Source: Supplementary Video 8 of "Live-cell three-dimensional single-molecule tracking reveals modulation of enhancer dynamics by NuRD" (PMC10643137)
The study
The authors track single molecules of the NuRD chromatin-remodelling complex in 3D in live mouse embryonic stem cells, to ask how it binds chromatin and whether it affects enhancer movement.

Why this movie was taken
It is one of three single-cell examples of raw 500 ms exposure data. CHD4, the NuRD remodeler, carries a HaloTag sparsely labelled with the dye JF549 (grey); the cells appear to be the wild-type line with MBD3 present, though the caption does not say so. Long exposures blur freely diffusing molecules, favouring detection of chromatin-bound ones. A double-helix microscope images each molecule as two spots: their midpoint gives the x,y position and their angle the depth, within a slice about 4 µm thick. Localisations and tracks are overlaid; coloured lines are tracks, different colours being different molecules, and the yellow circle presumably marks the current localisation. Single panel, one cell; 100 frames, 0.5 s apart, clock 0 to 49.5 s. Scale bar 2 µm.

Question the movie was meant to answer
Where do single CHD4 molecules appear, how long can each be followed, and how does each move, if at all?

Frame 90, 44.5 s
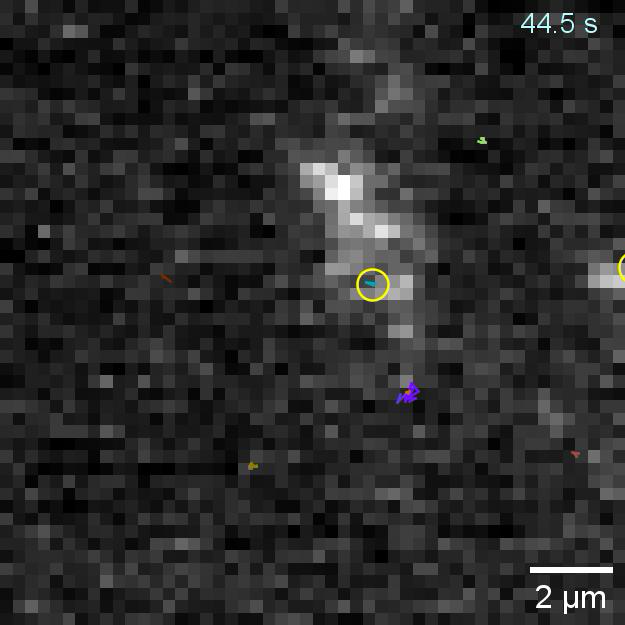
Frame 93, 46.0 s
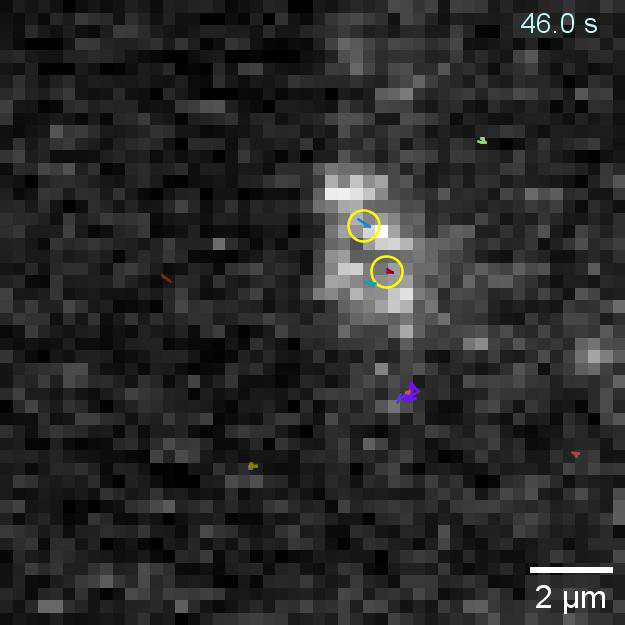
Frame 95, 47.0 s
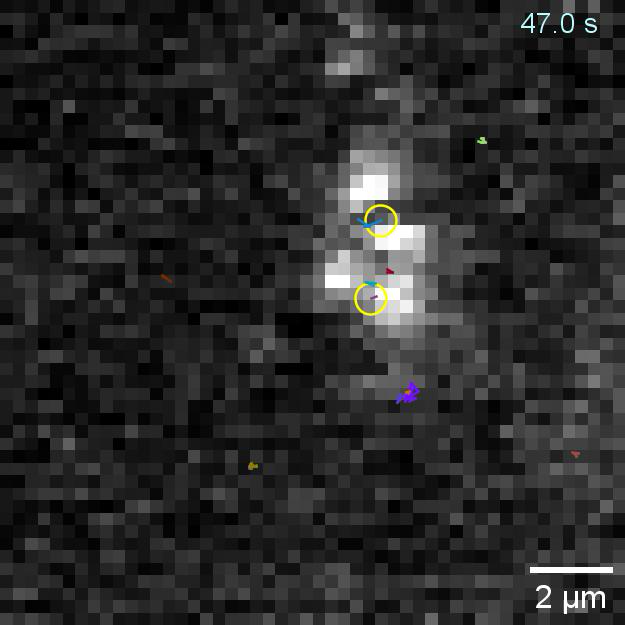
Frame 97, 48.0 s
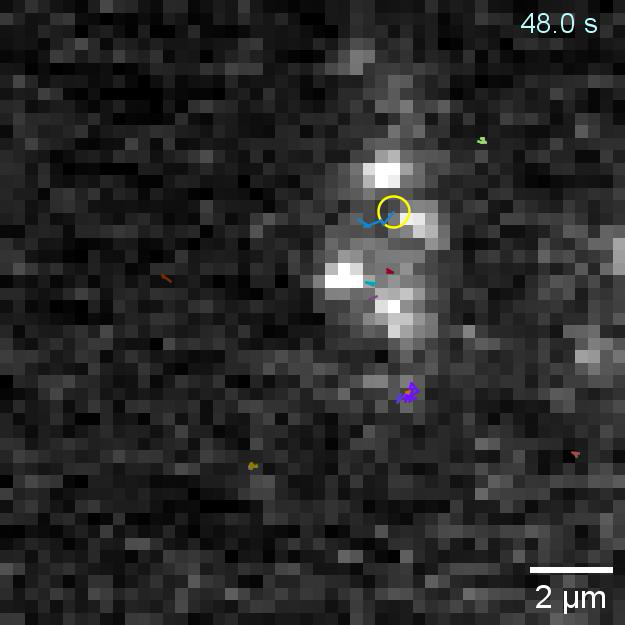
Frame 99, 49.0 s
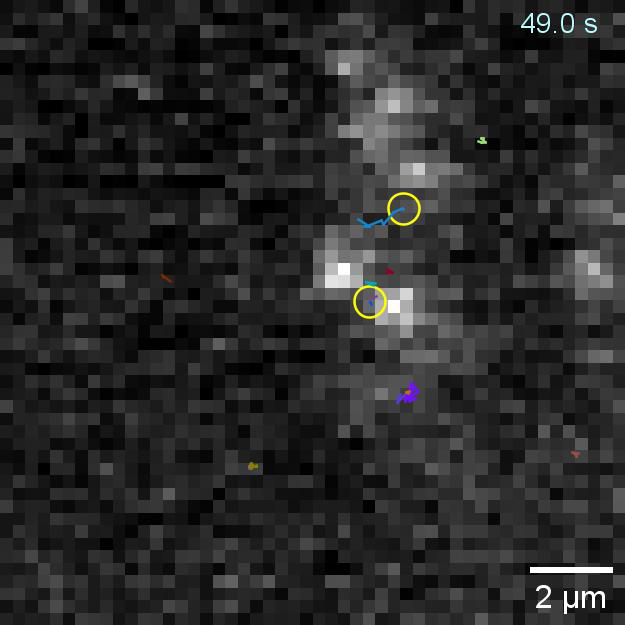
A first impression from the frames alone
One held CHD4 molecule creeps about 1 µm in one overall direction while its neighbour stays put. Seen: both lobes shift together by about 0.9 µm between 45.0 and 48.0 s, mostly after 46.0 s, and the pair turns at 46.5-47.0 s. The lower molecule, about 2 µm away, and the faint top pair do not follow, so stage or whole-nucleus drift does not explain it. The lobes stay compact, unlike the smear expected of free CHD4. Inference: it may ride a mobile chromatin segment, hop between nearby nucleosomes, or be in a slow loosely bound state. Its signal collapses by 49.0 s, so mobility may have risen before release, but that order is seen only once.

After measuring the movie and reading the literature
One bound CHD4 molecule drifts beside still neighbours
One chromatin-remodeller molecule really does travel about 0.8 micrometres in 3.5 seconds while its neighbour stays put, and one similar run appears in each of the two other cells opened, but this mobile bound behaviour is already a main claim of the source paper.

Two decisive tests cannot be run here: imaging CHD4 with a tagged locus, and comparing it with H2B at the same exposure. What follows establishes movement, not its cause.

One CHD4 molecule in this cell travels while its neighbour stays still. In frames 91-98 it keeps two compact spots as its midpoint moves. A joint fit of both molecules, with saturated pixels masked, keeps the movement: 0.87 µm net over a 1.32 µm path in 3.5 s. The scale bars in the cell movie and Video 2 disagree, so about 0.76 µm is possible. The pair turns by roughly 20 degrees, implying a depth change. The lower molecule nets 0.20 µm and its mean square displacement stays flat; the top pair shifts slowly, about 0.2 µm, the opposite way in y. The lower molecule is still at its site about 20 s later. Shared drift is therefore very unlikely.

The authors' overlay also tracks the run, but its frame-99 point has no matching pair and it splits the lower molecule into several tracks. The run should end at frame 98.

Similar runs occur in both other 500 ms cells, one each, making 3 of 26 overlay tracks. Refitting supports them: 1.22 µm in Video 6 and about 1.1 µm in Video 7. Still neighbours were refitted in two of the three cells.

Direction is undecided. The one-step diffusion coefficient, 0.021 µm2/s, is close to the paper's fast bound class (0.018). A random walk at that rate goes this far in 5% of windows and is as straight in 6%, before allowing for selection by eye; early steps go backwards, while the displacement curve rises faster than linearly. Smears before and after the compact phase keep slow hopping possible.

Rising mobility before release is not supported: over 21 tracks the last three steps average 0.135 µm and earlier ones 0.148 µm (p=0.49). Two of the three moving molecules do vanish soon after moving, but the paper finds track ends dominated by bleaching.

The behaviour is in the source paper. Fig. 3a shows a CHD4 track with motion in a defined direction, and 7% of bound CHD4 is assigned to that state. Extended Data Fig. 2 shows elongated fast tracks. The review file says the videos were added to show stationary and moving molecules together. This nine-point track, against an 11-point window, probably escaped classification. It illustrates a known state.

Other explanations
1. Fast undirected walk of bound CHD4 (sub-case of the best explanation; about 50% overall). For: 5-8% null probability before selection, back-steps. Against: MSD grows faster than linearly.
2. Loosely bound CHD4 hopping between sites, about 20%. For: streaks in frames 87-89 and dim smears in 99-100. Against: spots stay compact in 91-98; linkage to the smears is unproven.
3. Stage, cell or nuclear drift, under 3%. Against: still lower molecule here and two still neighbours in Video 7; the authors argue the same. The top pair's slow shift of about 0.2 µm is opposite in y.
4. Mis-pairing or crowding, under 5% for the displacement. Against: the joint fit keeps it. For: it does affect the overlay at frame 99 and the lower tracks.
5. Lateral shift of the double-helix midpoint with depth, under 5%; too large (inference, no calibration). Video 6 moves with the angle only 69-81 degrees.
6. Identity swap between two molecules, about 5%. Against: gradual steps, steady amplitude.
7. Mobility rises before release: not supported. In 21 overlay tracks the last three steps average 0.135 µm and earlier steps 0.148, p=0.49; track ends are dominated by bleaching.

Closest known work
PMC10643137 (source; opened) is nearest: same protein, exposure, motion class and same-cell still molecules. What is left as new is only this single unclassified track and the overlay faults around it, not a new biological result.
PMC10954219 (opened, passages): H2B and bound regulators switch between two low-mobility states; no micron-scale directional run in the passages read.
PMC8352589 (opened, passages): bound yeast remodellers diffuse about 2-fold more than H2B and often switch to free; yeast, not NuRD.
PMC6023872 (search result only, not opened): relevance unverified.

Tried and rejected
Drift (still neighbours). Overlap (joint fit keeps the motion). Need for directed motion (null 5-8%). Speed-up before track end (21 tracks, p=0.49). A first single-pair refit of Video 7 failed because it jumped to a neighbour; the joint refit replaced it, and its frame-30 point sits near the fit bound, so I use frames 20-29. Following the molecule in Video 2: no pair at its last site at frame 239; the top pair is bright there, but a link cannot be tested with every seventh frame. Two searches for directional runs of H2B or chromatin proteins gave no closer paper.

